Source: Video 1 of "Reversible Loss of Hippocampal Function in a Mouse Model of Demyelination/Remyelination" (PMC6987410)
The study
The authors image the hippocampus of living mice weekly through an implanted glass-bottomed window, before, during and after a diet containing cuprizone, which damages oligodendrocytes, and ask how neuronal activity compares across these periods.

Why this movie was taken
It is a baseline recording. This file's own caption is missing; from the file order, the text and the captions of the other movies it is most likely CA1 of mouse 1 (male) before the cuprizone diet. The mouse is a Thy1-jRGECO1a line 8.31 transgenic, lightly anaesthetised, with no stimulus given. Single greyscale panel, two-photon microscopy with 1100 nm excitation, one field of view. The signal is jRGECO1a, a red calcium indicator expressed mostly in projection neurons (brighter when calcium rises; much weaker in the nucleus than in the cytosol). Acquired at 30 Hz, with pairs of frames averaged for analysis; the printed clock runs from 0.20 to 199.47 s. No scale bar.

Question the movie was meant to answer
What spontaneous calcium activity do individual cells in this field show over about 200 s, and how does it vary between cells and over time?

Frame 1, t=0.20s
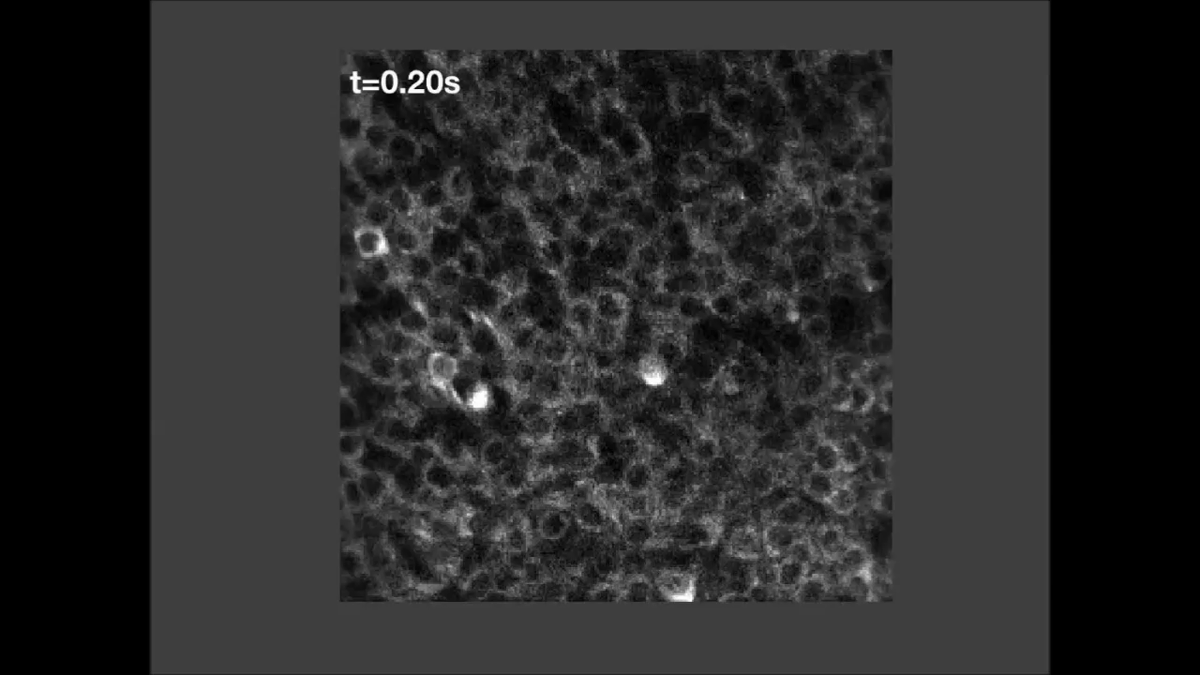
The field is a sheet of tightly packed projection neurons, most likely the pyramidal cell layer of CA1, cut across their cell bodies. jRGECO1a fills each thin shell of cytosol and is largely kept out of the nucleus, so most neurons appear as dim rings around dark centres, with a haze of dendrites and axons between them. Darker gaps are probably blood vessels or cells without indicator.

In CA1 generally, pyramidal cells receive excitation from CA3 and entorhinal cortex, while local interneurons keep firing sparse. When a cell spikes, and especially when it bursts, voltage-gated channels admit calcium; the indicator brightens within tens of milliseconds and fades over several hundred as calcium is bound and pumped out. With no stimulus and light anaesthesia, the recording probes spontaneous firing in a presumably myelinated circuit, the reference for later demyelination.

At this instant nearly all cells sit near baseline and only a handful stand out. Some keep a ring with a dark or greyer nucleus, one with a bright process beside it, as expected of a healthy neuron with raised calcium or high expression. Two others are bright compact bodies without a clear dark nucleus; they could be strongly active, cut off-centre, or overfilled, perhaps unhealthy cells. One frame cannot separate these: active cells should fade, persistently bright ones should not.

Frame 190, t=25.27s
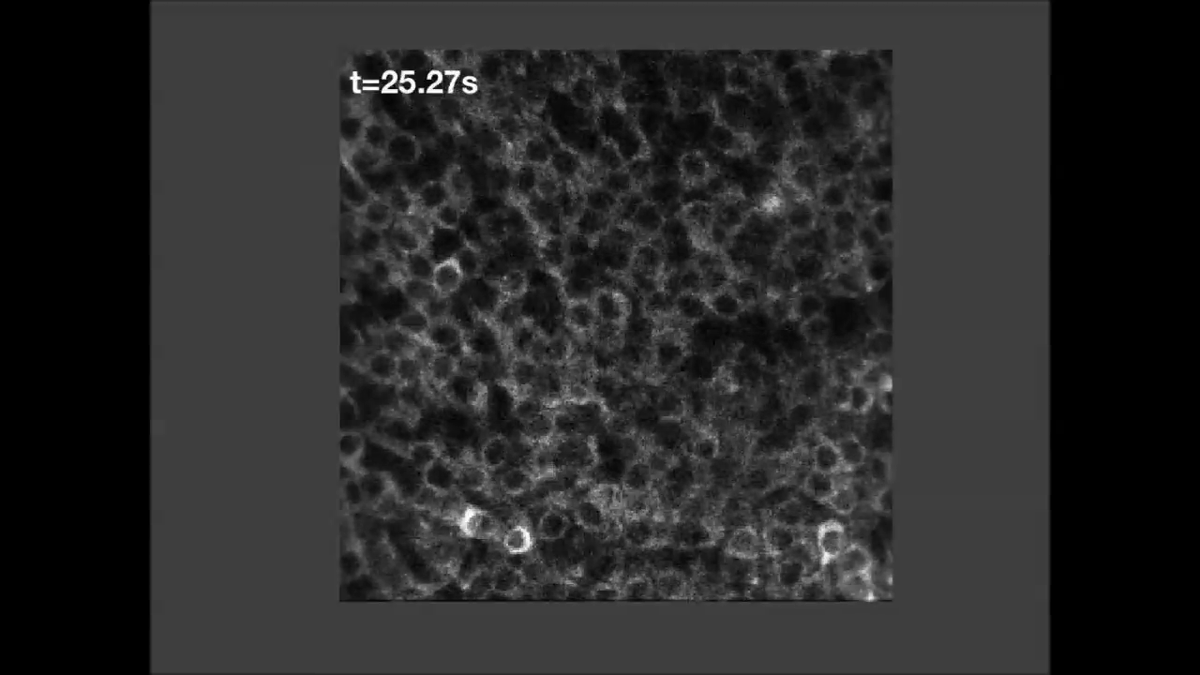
Activity here is sparse and keeps changing hands: a few neurons at a time carry raised calcium while most of the layer stays at baseline. Both central compact bodies bright at 0.20 s have lost about two thirds of their signal by 0.87 s and are near baseline by 1.67 s. This argues against permanently overfilled, unhealthy cells; those bodies were more likely active somata cut off-centre. The same dim rings remain in place, so a focus shift is an unlikely cause.

A scattered group fires almost at once at 0.87 s: two neighbours near the lower left, an upper soma, and a left-side neuron already raised at 0.20 s, which therefore burst again. Others take over by 2.07 s. Near the right edge, one neuron is bright at 4.47 s and dim by 8.47 s, when its immediate neighbour is bright, so adjacent cells need not fire together. By 25.27 s several neurons stand out, including two close neighbours, with jRGECO1a bright in the cytosol around dark nuclei. Short bright streaks at 21.27 s are probably dendrites or grazed somata.

Each transient probably reports a spike burst, with inhibition and sparse excitatory drive keeping most neighbours quiet.

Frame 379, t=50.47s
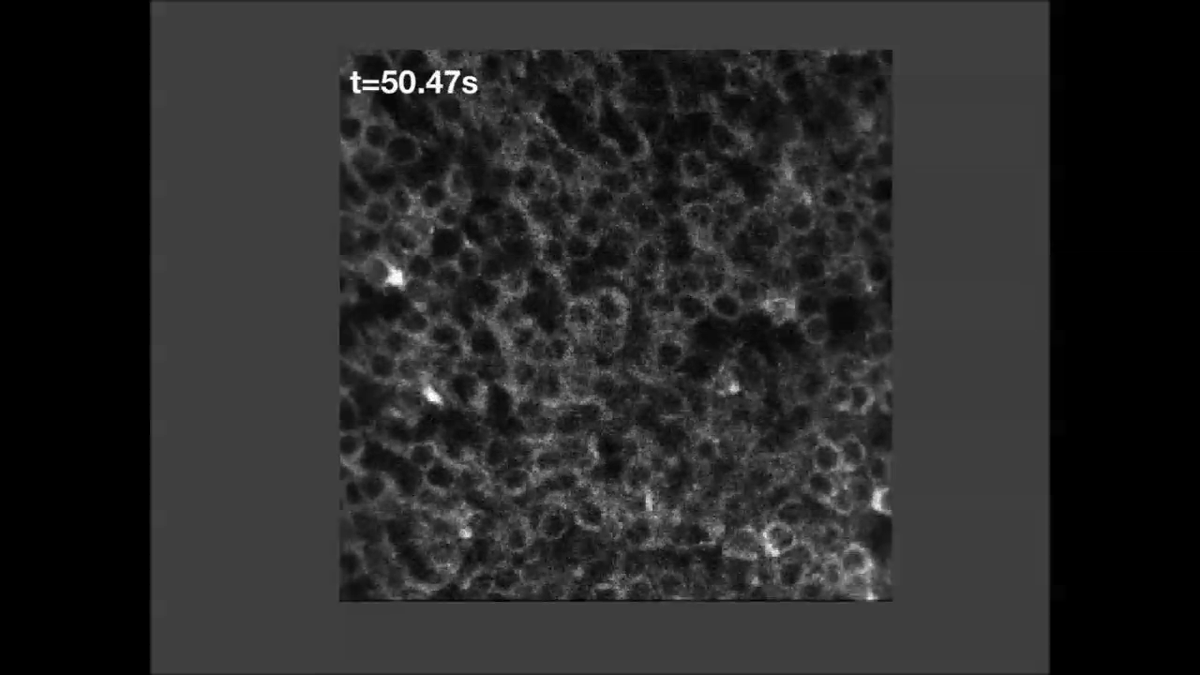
Some neurons fire repeatedly while most stay at baseline, so activity is unevenly shared as well as sparse. The left cell of the bright pair at 25.27 s is already recovering then, and is dim at 33.67 s, bright again at 42.07 s and dim at 46.07 s. Its partner fires again at 27.27 s while the left cell stays near baseline, and does not rejoin it at 42.07 s, so their earlier overlap was not fixed coupling. A soma at the left edge brightens at 33.67 and 46.07 s and is dim between; one at the right edge does so at 38.07 and 50.47 s.

Other neurons appear in only one of these bursts of activity, such as the intense cytosolic ring at 33.67 s. A short streak lights up at nearly the same place near 28, 38.07 and 50.47 s, probably a dendrite carrying calcium from repeated spiking.

Repeaters probably have stronger excitatory input, weaker inhibition or higher intrinsic excitability. Brightness alone cannot rank firing, because indicator expression and the plane of section differ between cells.

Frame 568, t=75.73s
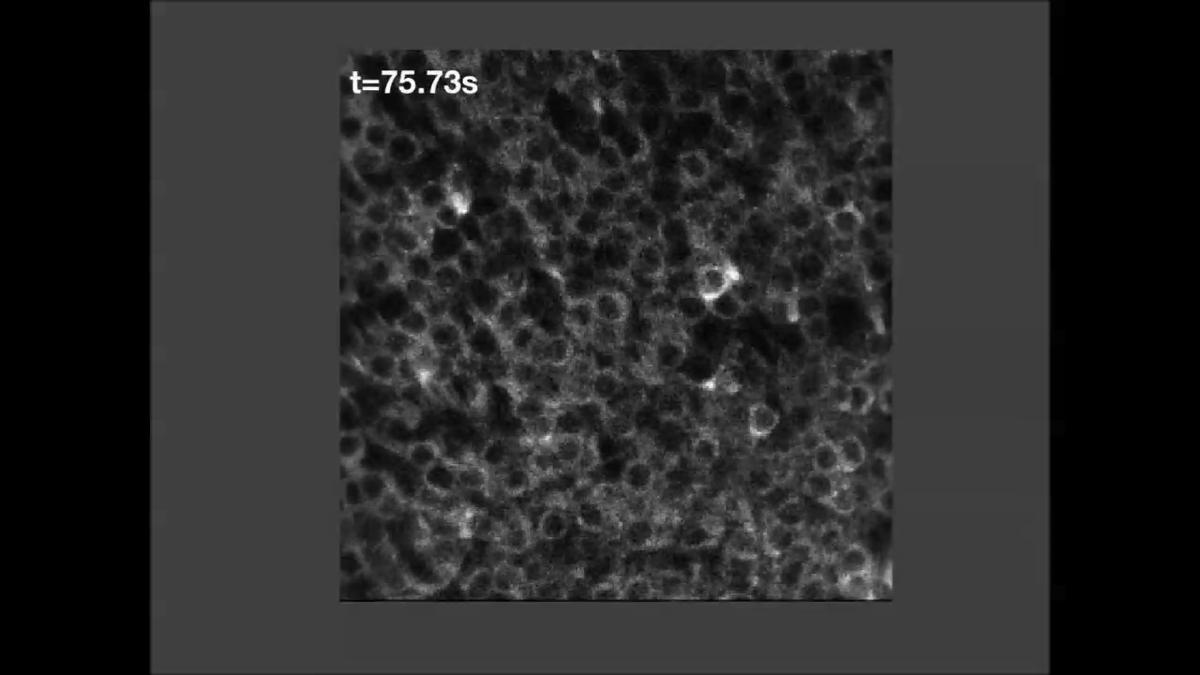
Activity briefly broadens, then returns to scattered single cells. Many small sites brighten together at 51.67 s, and at 54.93 s several thin processes and a few somata are bright across the layer. By 55.73 s these processes have mostly faded and separate somata show intense cytosolic calcium; the processes bright near 58.93 s are new ones. Many of the streaks slant the same way, so they are probably dendrites of active neurons. The resting rings stay in register through the broadening, so a tilt or focus shift is not a likely cause; a shared excitatory volley is possible.

By 62.93 s separate somata dominate, and at 64.13 s the layer is almost silent. One neuron near the right edge bursts at about 62.5 s, is back at baseline by 64.13 s, and fires a second time at about 66.5 s. Two adjacent cells at the bottom edge take turns, one at 62.93 s and its neighbour at 71.73 s.

At 75.73 s a bright soma and a compact body touching it are active together, while the edge cells bright at 50.47 s are dim. Neighbours therefore sometimes coincide and sometimes alternate.

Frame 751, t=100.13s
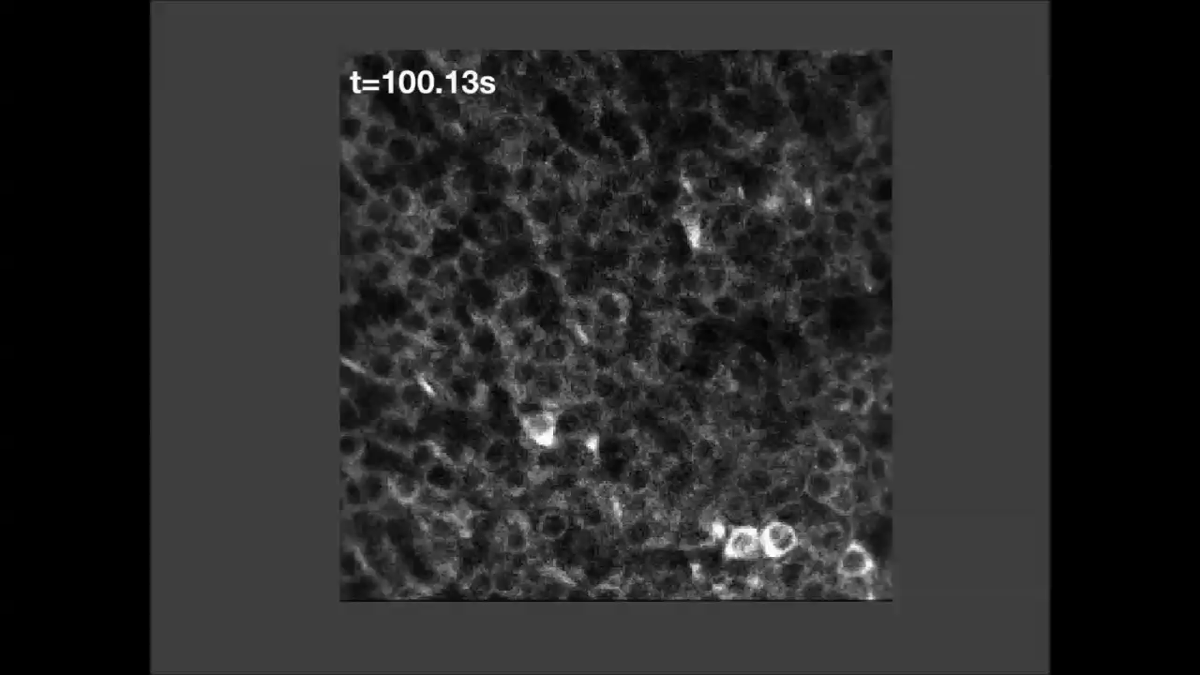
Network activity waxes and wanes here, and familiar neurons fire again within it. By 83.73 s the layer is almost silent apart from two adjacent, moderately bright cells near the bottom edge; at 87.73 s several scattered somata have strongly raised calcium, and at 92.93 s the layer is nearly silent again. The baseline rings stay in view throughout, so this is unlikely to be a loss of focus. Shared swings in excitatory drive or inhibition could produce such lulls, but chance overlap of independent bursts could too.

An elongated upper soma with a process is bright at 79.73 and 92.13 s and dim between, so it probably burst twice. The soma bright at 75.73 s also returns at 92.13 s, this time without its touching compact body, so that pairing was not fixed.

At 100.13 s two adjacent somata near the bottom edge have very bright cytosol, while the cell beside them, active at 96.13 s, is dim. The right-hand cell is already bright at 99.73 s, when the left is only partly raised, and both peak at 100.13 s. Common input could recruit such neighbours within a few tenths of a second, but one event cannot show it.

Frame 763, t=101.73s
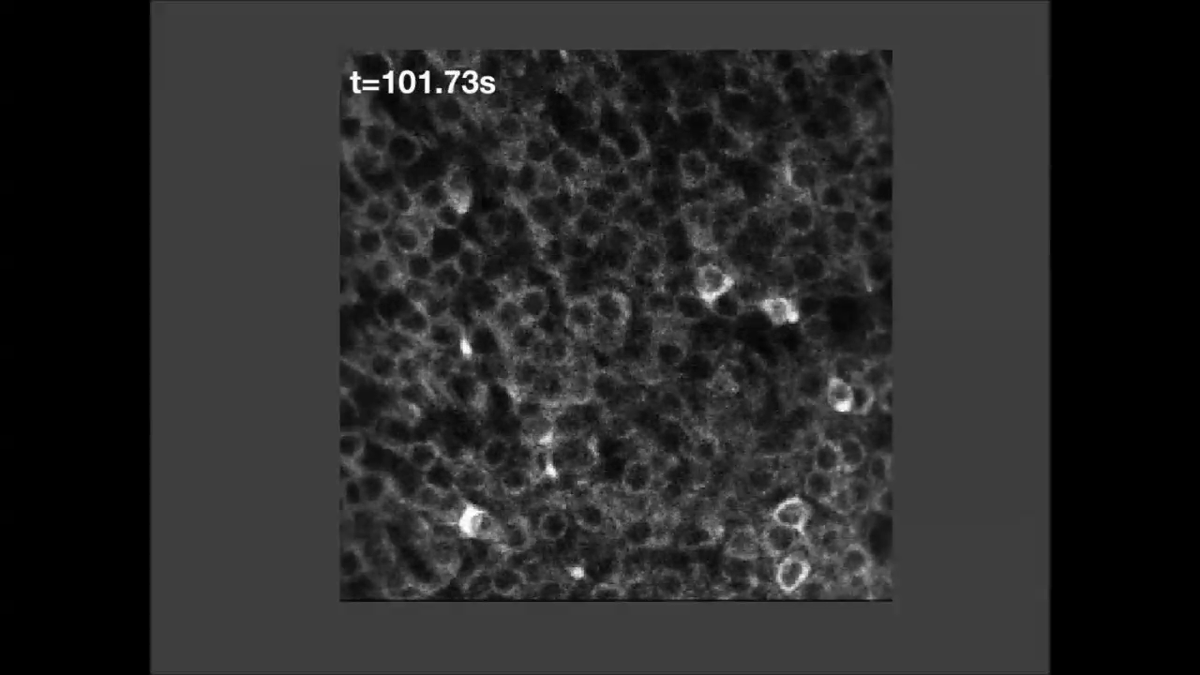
Finely spaced views now show single transients: jRGECO1a jumps quickly when a neuron fires, then fades over about a second as calcium is bound and pumped out. The bright pair near the bottom edge has already dimmed strongly by 100.53 s and is near baseline by 101.33 s. Its two cells fade in parallel, consistent with near-simultaneous bursts, although their onset was not captured here. A central soma stays bright at 100.53 s and fades later, so it probably fired longer or again.

As these cells recover, others take over. A soma just above the pair goes from dim to intense between 100.93 and 101.33 s, and has begun to fade by 101.73 s, when one below the pair brightens. Several other scattered somata also light up within that last 0.4 s. Such a cluster after a brief lull suggests a shared excitatory volley or momentary release from inhibition, but independent bursts remain possible.

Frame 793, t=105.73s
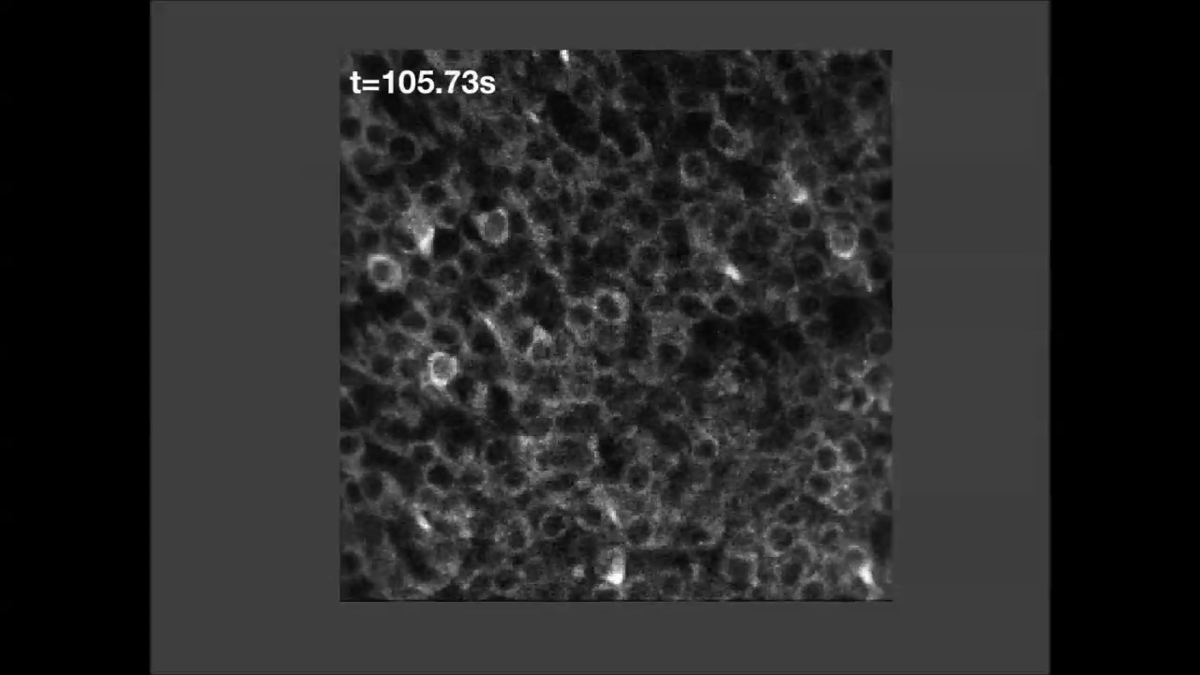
The surge at 101.73 s is brief and does not recruit a fixed group: its bright somata have largely dimmed by 102.53 s, and the next burst of activity uses different cells. In between, the layer fires in ones and twos. A central soma and one near the bottom edge are bright at 102.53 s and fading by 102.93 s, matching the roughly one-second clearance of calcium seen earlier. Two touching cells toward the right edge are bright together at 103.73 s and back near baseline by 104.53 s, another case of neighbours coinciding. A small compact spot near the bottom edge, bright at 101.73 s, lights up again at 104.53 s, so that structure, perhaps a dendrite or grazed soma, probably fired twice.

At 105.73 s scattered somata, mostly toward the left, and several short processes are bright together. If shared drive produces these clusters, inhibition and each cell's own inputs probably select a different subset each time; chance overlap remains possible.

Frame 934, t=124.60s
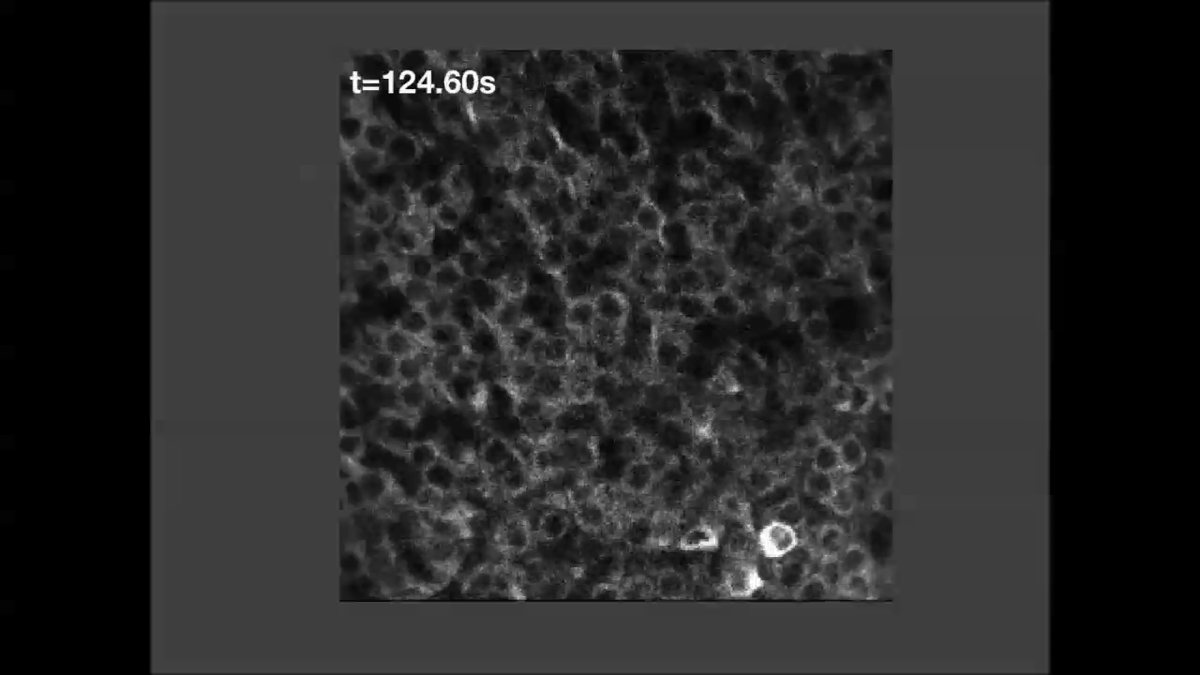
Firing passes between scattered cells and falls mostly to small numbers before several neurons activate together again. The left-side group active at 105.73 s is quiet by 109.00 s, when another left-side soma and one at the bottom edge are bright. The bottom-edge cell and its immediate neighbour are then bright together at 109.80 s. By 115.00 s no somatic ring stands out, and the brightest sites are two small compact spots, probably grazed somata or dendrites.

At 121.40 s several somata near the bottom have raised calcium. Two of them, a strong cytosolic ring and a flattened soma, return to baseline by about 123 s and then burst again: the ring at 123.80 and 124.60 s, the flattened soma only from 124.60 s. Their second bursts therefore do not start together. The flattened soma had also fired near 111.80 s, making it another repeater.

Although the 121.40 and 124.60 s groups lie low in the field, upper cells fire too, for example at 113.80 s, and the lower part has roughly its share of transients. Shared local input could explain these groups, but chance is possible.

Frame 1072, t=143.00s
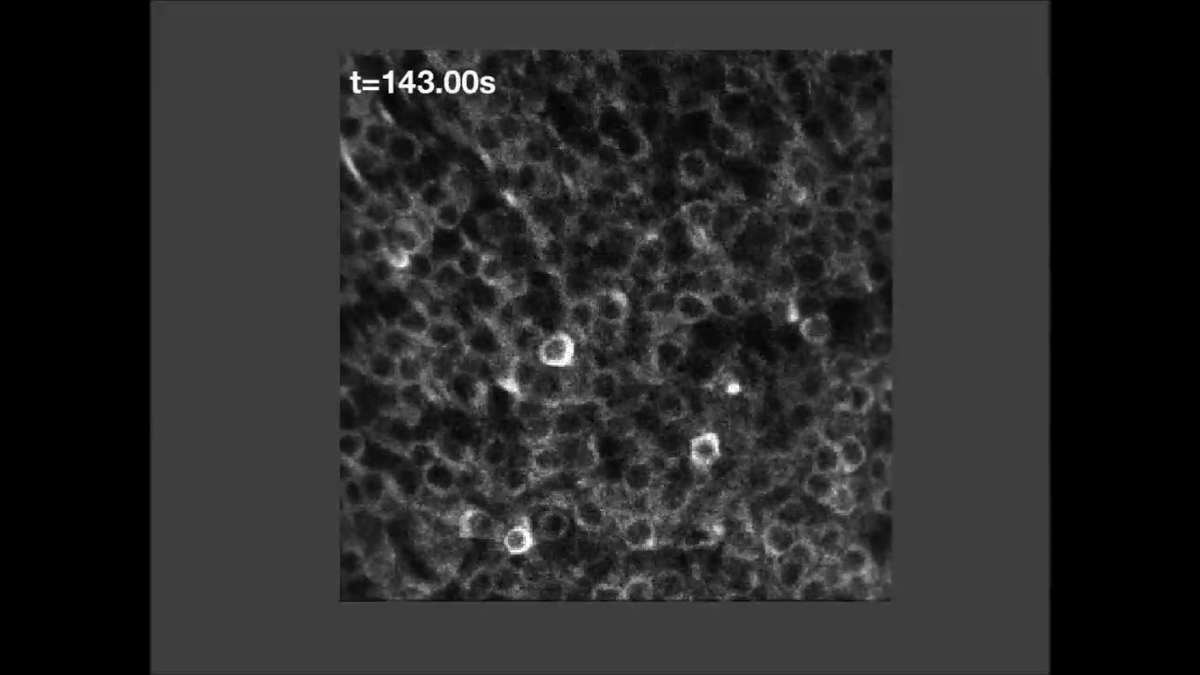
Firing continues to move across the layer, so the low-lying group at 124.60 s was a passing event rather than a stable hot spot. By 127.80 s that group has dimmed and several somata toward the lower left have raised calcium. At 132.60 s no neuron clearly stands out, the quietest moment so far, and only a few weak sites are raised at 133.80 s. By 137.00 s separate cells fire near the left and right edges.

Repeaters recur within this turnover. The flattened soma dims by 127.80 s and is bright again at 130.60 s; a lower-left soma is bright at 127.80 and 137.00 s and more weakly at 143.00 s, dim between. Of two neighbours near the right edge active at 137.00 s, one is bright first, recovers by about 138 s and fires again near 139.4 s; the other starts later, stays high until about 137.8 s and does not return. Each keeps its own burst timing.

A long slanted process also brightens at 139.80 s, probably a dendrite whose soma may lie outside the plane. At 143.00 s scattered somata are active, including bright central and lower cells; differing inputs and excitability probably explain the mix.

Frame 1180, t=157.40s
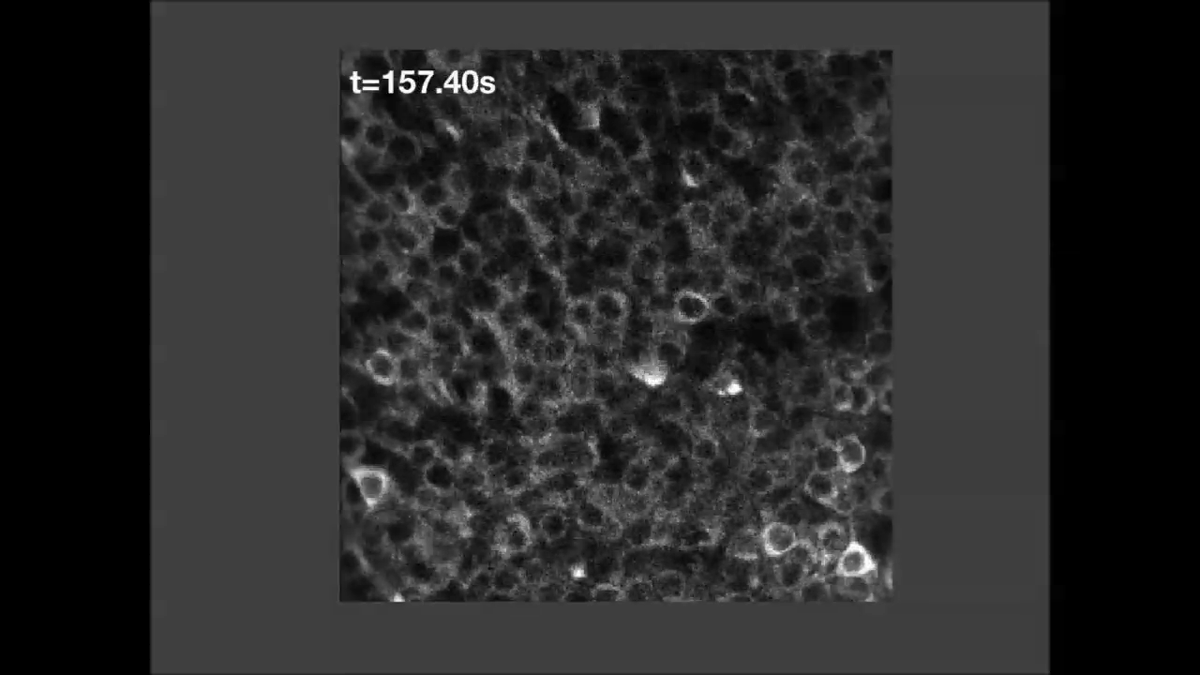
Activity passes through another quiet spell and then returns in a largely different set of neurons. The central and lower somata bright at 143.00 s have dimmed by 145.40 s, when a cell touching the central one is active along with a few on the left. At 147.80 and 150.20 s only one to three cells or fragments have raised calcium. Firing rebuilds toward the right edge at 155.00 s, and by 157.40 s several somata there and on the left show bright cytosol around dark nuclei.

Some members return: the neighbour of the central soma is bright at 145.40 and 152.60 s but dim between, and a small compact structure, probably a grazed soma or dendrite, is bright at 143.00 and 157.40 s. These pauses far outlast calcium clearance, so separate bursts are likely. The pattern fits waxing and waning shared drive, with each cell's inputs and excitability deciding who joins, though chance overlap of independent bursts remains possible.

